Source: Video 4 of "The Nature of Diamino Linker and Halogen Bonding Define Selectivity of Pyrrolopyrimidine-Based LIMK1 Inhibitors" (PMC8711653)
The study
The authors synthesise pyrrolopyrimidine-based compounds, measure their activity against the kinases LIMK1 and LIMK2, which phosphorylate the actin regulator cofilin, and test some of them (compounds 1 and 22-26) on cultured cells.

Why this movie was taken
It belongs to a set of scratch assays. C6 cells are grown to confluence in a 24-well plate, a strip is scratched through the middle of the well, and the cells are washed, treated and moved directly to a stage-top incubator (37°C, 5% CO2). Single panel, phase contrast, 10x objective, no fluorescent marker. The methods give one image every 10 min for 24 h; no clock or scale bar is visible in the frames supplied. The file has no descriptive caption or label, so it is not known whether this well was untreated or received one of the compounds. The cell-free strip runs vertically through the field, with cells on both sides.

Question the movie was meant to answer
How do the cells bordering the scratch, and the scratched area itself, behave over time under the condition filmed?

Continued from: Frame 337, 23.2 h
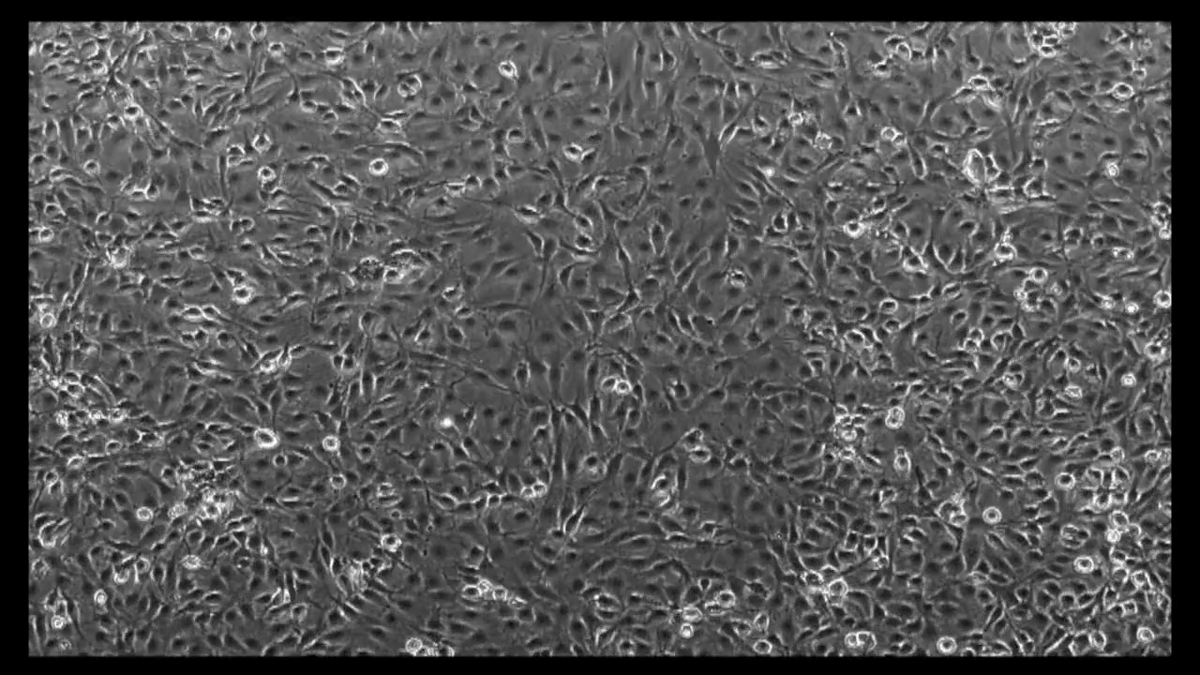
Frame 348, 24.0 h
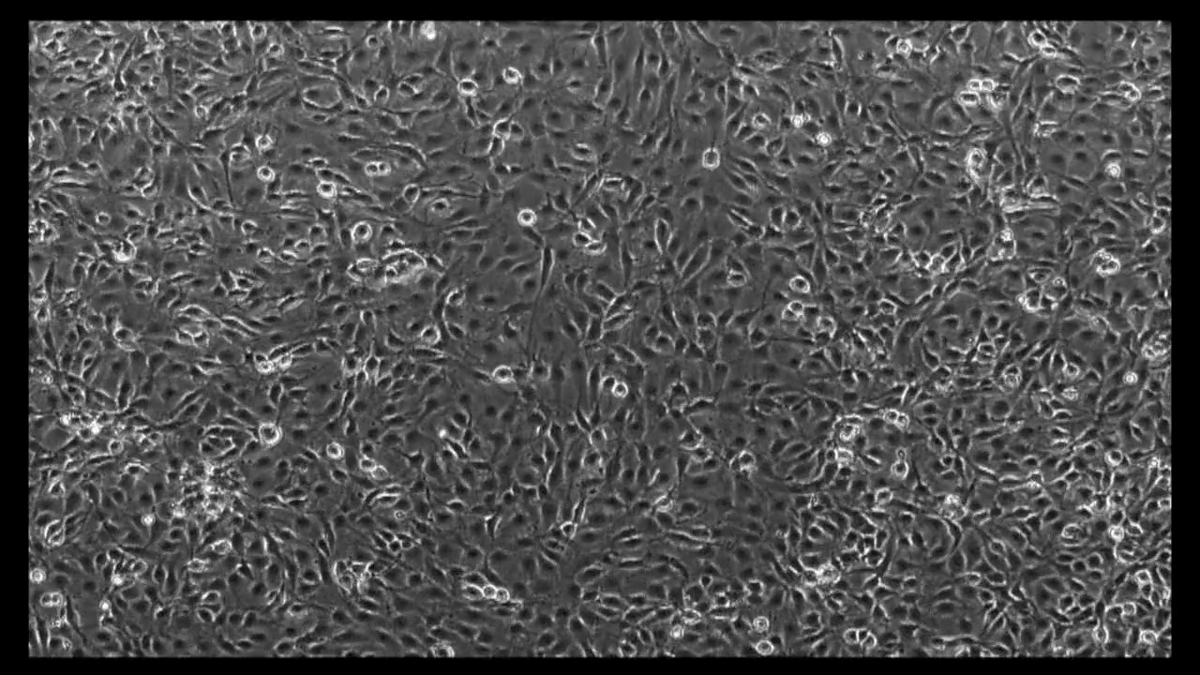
Division continues in the closed layer at the end of the recording, with little net migration. In the right layer, two of the round cells seen at 23.2 h become pairs by 23.5 h and flatten soon after, while a third divides by 23.7 h and dims more slowly. Several neighbours also lose their bright rims, so that wave of rounding was at least partly mitotic rather than mere crowding.

Near the top of the former strip, a dark, stretched cell rounds between 23.4 and 23.5 h and remains single, probably in mitosis. A spindle in the lower strip completes more of the cycle: it is round by 23.5 h, a pair by 23.9 h and fading by 24.0 h. Elongated colonisers can therefore still dismantle adhesions and divide.

One two-bodied right-layer cell stays narrow-waisted, consistent with delayed separation or a bleb. The small bright body left of mid-strip dims without re-spreading, supporting death. Closure has succeeded, but LIMK status remains unresolved without a control.

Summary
C6 glioma cells close the scratch by combining migration with division. Freed from neighbours on one side, border cells elongate, protrude and adhere, probably driven by actin assembly and by the turnover that cofilin supports and LIMK restrains. Little advance shows at 0.2 h, but from about 0.5 h both borders move as loose fronts at a steady pace, the gap losing about 6-7% of its starting area per hour. It has narrowed by about 40% at 5.7 h and by about two thirds at 9.7 h, after which the advance slows. Isolated cells in the gap repeatedly extend and withdraw processes, mostly with little net travel. Cells in the layers, at the edges and in the gap round up, divide and re-spread, so mitosis interrupts movement but adds colonisers; the lowest gap cell is a pair at 11.8 h. By 14.9 h elongated cells bridge the strip, leaving pockets. The last large pocket fills by about 19.5 to 20 h, and the layer is effectively continuous by 21.1 h. Division continues to 24.0 h, when the former strip still holds flatter, less crowded cells.

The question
The movie answers the question clearly for this well, but only partly for the study. Border cells change from a ragged, barely protruding edge at 0.0 h to advancing fronts at 5.7 and 9.7 h. At 11.8 h the gap still holds shape-changing and dividing cells; bridges then subdivide it, and at 24.0 h a continuous layer covers it. Migration and cytokinesis therefore both suffice for closure under this condition. Their separate contributions were not measured, because division was not blocked. Among five other scratch movies from the same paper, three wells close on a similar schedule (half the area covered at about 7.5 to 8 h, against 6.6 h here), while two stay open at 24 h with about 40% and 65% of the gap left. This well therefore behaves like the fast-closing group. The slow wells already look different at the start, with rounder, brighter cells, and none of the treatments is identified here, so the movie cannot show whether LIMK was inhibited.

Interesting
First, isolated gap cells divide and their probable daughters help build bridges (11.8 to 14.9 h), so mitosis may seed closure locally. I am confident of the divisions, less so of their importance. Tracking nuclear-labelled lineages, with and without a division blocker, would test this.

Second, several gap cells lie along a fine line (5.7 and 9.7 h), although one later reaches sideways off it (11.3 h). One of them keeps a rounded body and a single process along the line for about eight hours before it divides at 19.4 h. A scratch groove may guide them, but few cells are involved and the line's nature is unknown. Patterned grooves, compared with a barrier-made gap, would test guidance.

Third, re-spreading after division varies far more than mitosis itself. The closely tracked cells divide within about 20 to 60 min of rounding and most daughters flatten within an hour, but two pairs, formed at 18.8 and 19.4 h, are still compact at 24.0 h. Weak adhesion, incomplete separation or altered cofilin regulation could explain this. The timings are fairly secure, the cause is not. Imaging labelled chromosomes and actin in control and LIMK-inhibited wells would distinguish these.

